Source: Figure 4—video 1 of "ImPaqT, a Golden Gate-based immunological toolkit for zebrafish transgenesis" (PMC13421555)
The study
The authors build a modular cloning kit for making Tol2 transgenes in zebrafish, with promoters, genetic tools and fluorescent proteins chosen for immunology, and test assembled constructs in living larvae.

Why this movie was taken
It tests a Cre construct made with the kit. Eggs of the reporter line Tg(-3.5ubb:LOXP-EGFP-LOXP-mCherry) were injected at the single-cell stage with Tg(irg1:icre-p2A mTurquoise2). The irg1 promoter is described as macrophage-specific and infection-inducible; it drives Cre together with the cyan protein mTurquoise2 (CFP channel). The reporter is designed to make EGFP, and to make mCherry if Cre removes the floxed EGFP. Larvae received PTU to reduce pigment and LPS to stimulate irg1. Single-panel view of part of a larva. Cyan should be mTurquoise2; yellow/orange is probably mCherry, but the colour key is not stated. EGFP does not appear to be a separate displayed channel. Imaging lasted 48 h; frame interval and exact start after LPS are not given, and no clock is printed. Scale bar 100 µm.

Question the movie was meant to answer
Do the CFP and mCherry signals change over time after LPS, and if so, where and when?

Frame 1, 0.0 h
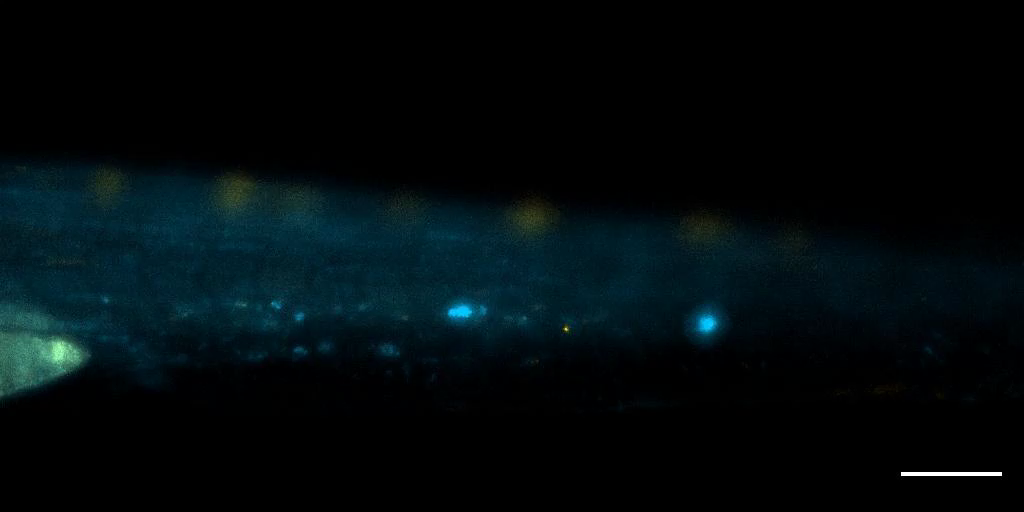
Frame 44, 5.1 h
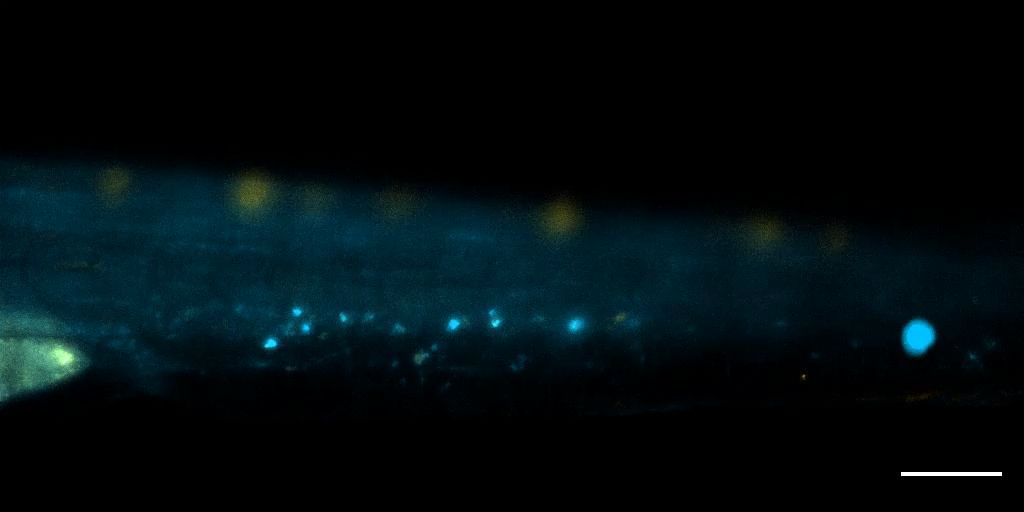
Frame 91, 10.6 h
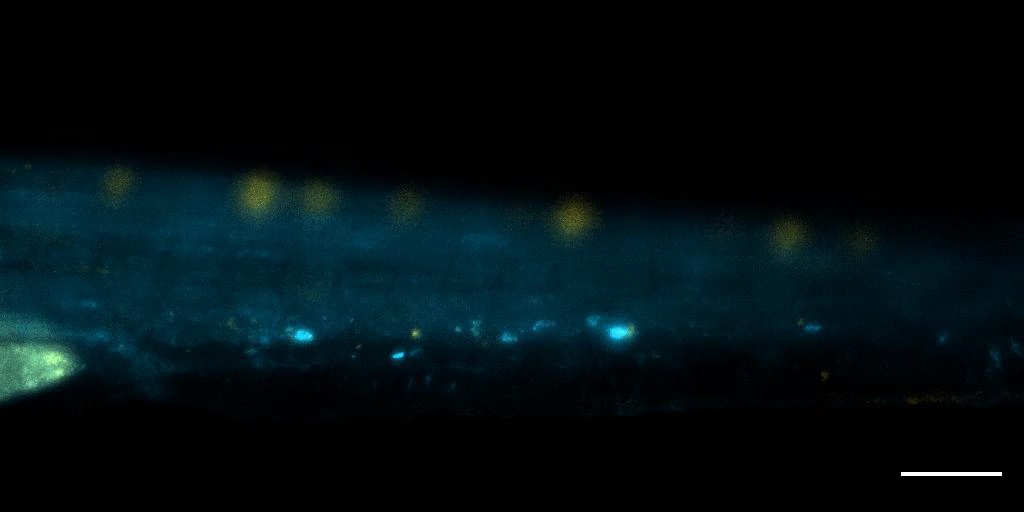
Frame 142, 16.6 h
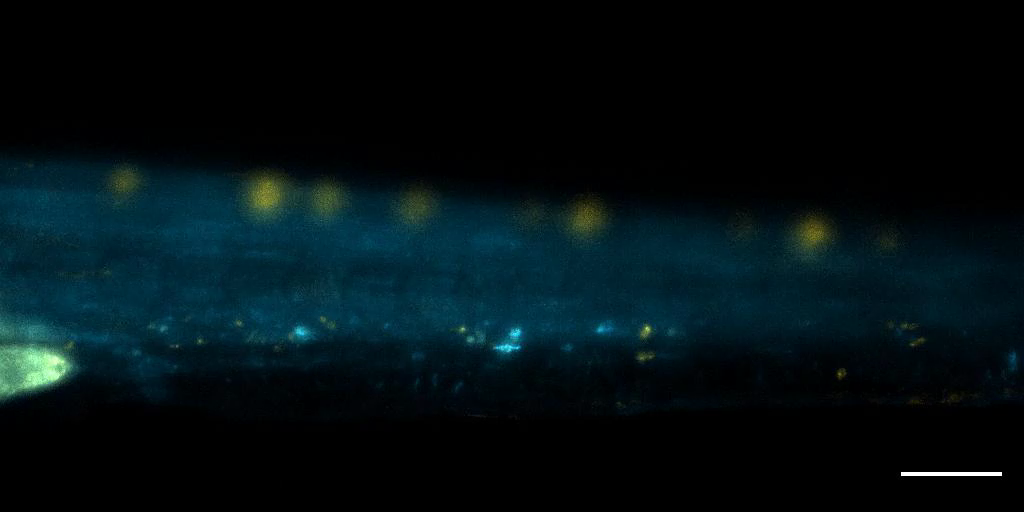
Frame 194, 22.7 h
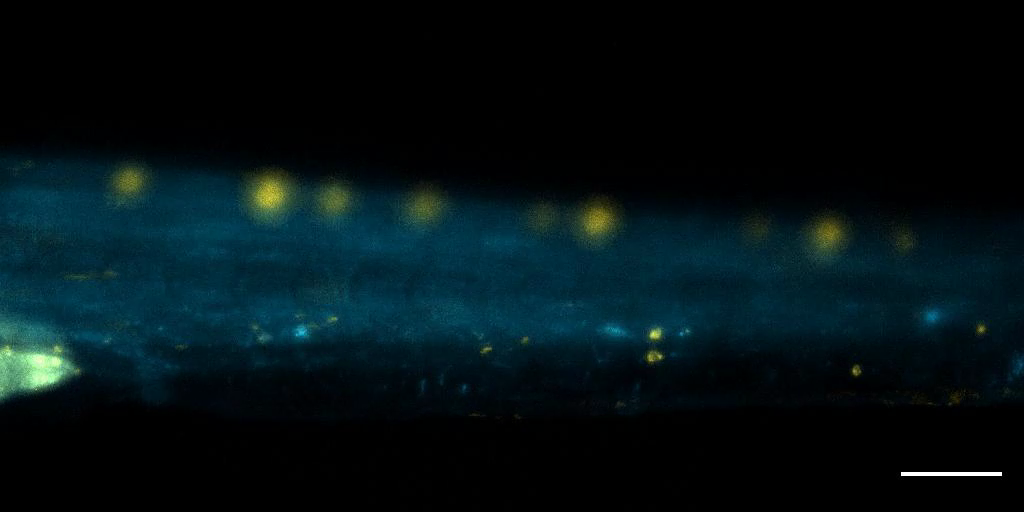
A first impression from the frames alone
An irg1-reporter cell travels as a ballooned sphere about 30 µm wide, then collapses in place to a small remnant. Seen: at 0-1.3 h the cell is a compact core inside a dim halo. By 4.0-5.1 h it is a uniform bright disc about 30 µm across against the scale bar, while still moving tailward. At 6.8 h only a small body remains almost exactly where the disc was at 5.1 h. Known: a rounded larval macrophage is normally nearer 10-15 µm, and zebrafish have a cytosolic LPS-sensing, caspase-dependent lytic death pathway. Inference: swelling followed by collapse in place fits lytic death of an activated macrophage better than crawling out of depth, and moving while ballooned would be unusual. Detector saturation or defocus of a superficial cell could exaggerate the width. The early halo suggests some blur.

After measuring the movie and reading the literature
A bright macrophage vanishes, leaving a small remnant
One very bright macrophage-reporter cell moves towards the tail tip, settles, and within one 30-minute interval is replaced by a small spot that stays put for about three hours, but its apparent swelling to 30 µm is mostly overexposure and blur.

One macrophage-reporter cell in the ventral tail travels tailward for about 4.5 h, settles, and disappears. The tests that would say how it ended, raw z-slices and a death marker, cannot be run on this movie, and the control larva lacks the construct. The journey and the loss are seen; the ballooning is not established and the cause of loss is untested.

The movie holds 96 images about 30 min apart. The cell moves some 210 µm, then keeps its place to within a few micrometres at 4.5-5.5 h. By 6.0 h at least 88% of its displayed signal is gone. A punctum lies about 3 px from its last centre. It was not visible there earlier, was the only one so bright in the posterior field, moved only with growing tissue, and had faded by 9 h. This suggests death in place, at about even odds. Against it, of 4 abrupt losses of bright cells, only this one left such a spot; bright cells often leave view, and this one may have shed a fragment.

The size is largely a display effect. Saturated pixels rise from 60 to 420 while apparent width rises from 19 to 33 px. The faint outline, 39-44 px at 0-2 h, contracts to 34 px at 3 h and returns to 40 px, never above its early width. From 2.5 h onward, brightening and clipping alone reproduces the final profile (4 of 4 images). It does not from 0-2 h (0 of 5): there the halo must also shrink, to about 0.7 of its size. I read this as a depth change, untested. A late diameter increase of 10-20% fits slightly better than none and is not excluded.

LPS-driven pyroptosis fits poorly. Cultured mouse macrophages gain at most about half their volume from some 13 min before rupture and stop moving before swelling. A true 30 µm sphere would need at least an eight-fold gain, lasting hours, while travelling. By eye, Fig. 4D's 5 h image matches movie time 4.5 h, so the cell was bright near 0.5 h after LPS and probably earlier. Mosaic overexpression or Cre toxicity is as plausible.

In the passages read, the paper treats expression as transient and does not mention this event; its figure crop omits the cell. The nearest paper opened, PMC5682879, already describes sudden fluorescence loss in dying macrophages, so nothing new is established.

Verdict: the apparent 30 µm ballooning is mainly a saturation and blur artefact. One cell's abrupt loss with a co-located remnant stands, of unknown cause.

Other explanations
1. LPS-triggered pyroptosis of a migrating swollen macrophage: about 7%. For: LPS was given; abrupt loss; a late 10-20% diameter rise is not excluded. Against: large swelling is not needed; duration and continued movement do not fit checks. Fig. 4D's '5 h post LPS' matches movie 4.5 h by cell pattern (by eye), so frame 1 is near 0.5 h after LPS, before the paper's stated onset of about 4 h, yet this cell was already among the brightest; its expression probably preceded LPS (inferred). Zebrafish caspy2 work concerned mainly fibroblasts and gut in the passages read. Untested: caspase inhibition, propidium iodide.
2. Apoptosis, necrosis or Cre/overexpression toxicity in a mosaic F0 cell: about 43%. For: high expression and a compact, persisting fragment. Against: no marker, no Cre-free irg1 time-lapse. Untested.
3. The cell moved out of depth or field, leaving a fragment or by chance over a separate punctum: about 45%. For: 3 of 4 abrupt losses left no spot; the halo change implies depth change. Against: no comparable cell appears at 6.0 h; the right edge is about 105 µm away, 1.7 times its fastest step; the punctum is new and co-located.
4. Splice, drift or global focus loss: under 3%; drift is smooth and sharpness steady.
5. Autofluorescence: under 2%; none cyan-only in the control.

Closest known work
Nearest: PMC5682879 (opened): single mouse macrophages stop moving at membrane permeabilisation, swell, and lose cytosolic GFP/tdTomato within minutes. Same: abrupt loss of cytosolic fluorescence. Different: in culture, no travel while swollen. What is left as new: nothing established.
PMC6294780 (opened): swelling up to 50% in volume from about 13 min before rupture in mouse macrophages. Different: far smaller and faster.
PMC12830592 (opened): cell-death pathways control macrophage turnover in uninfected zebrafish larvae. Same: larval macrophage death is normal. Different: population data and infection.
PMC7181687 (opened): marks remnants of dead mpeg1 macrophages in the zebrafish caudal haematopoietic region. Different: mycobacterial infection, fixed larvae.
PMC10328535 (opened): live ASC-induced swelling, rounding and lysis in zebrafish skin cells, in minutes.
PMC6076302 (opened): caspy2 LPS sensing in zebrafish fibroblasts and larvae; no live macrophage swelling in the passages read.
PMC12886890 (opened): irg1 knock-in reporter, LPS-activated microglia; no such death in the passages read.

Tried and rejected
Single gain-and-clip explanation from the earliest images: rejected, fails in 5 of 5 at 0-2 h when all thresholds are used; an earlier match at the 90 level only was too lenient. Outline growth as a test of ballooning: not above the early width, though it re-expands after 3 h. Global focus jump: no. Punctum already at the site: not visible at 0-3 h. Bright cell reappearing at 6 h: none. Remnant later becoming an mCherry cell: it faded; no yellow successor could be linked. Repeat: the cyan cell near (390,358) brightened from 11,443 (0.5 h) to 48,841 (4 h) and was gone at 4.5 h with a small punctum about 18 px away; not co-located, so not counted. Dorsal pigment drift estimate gave a constant and was discarded. The loss count uses a 65 px search limit and cannot separate departure from death.

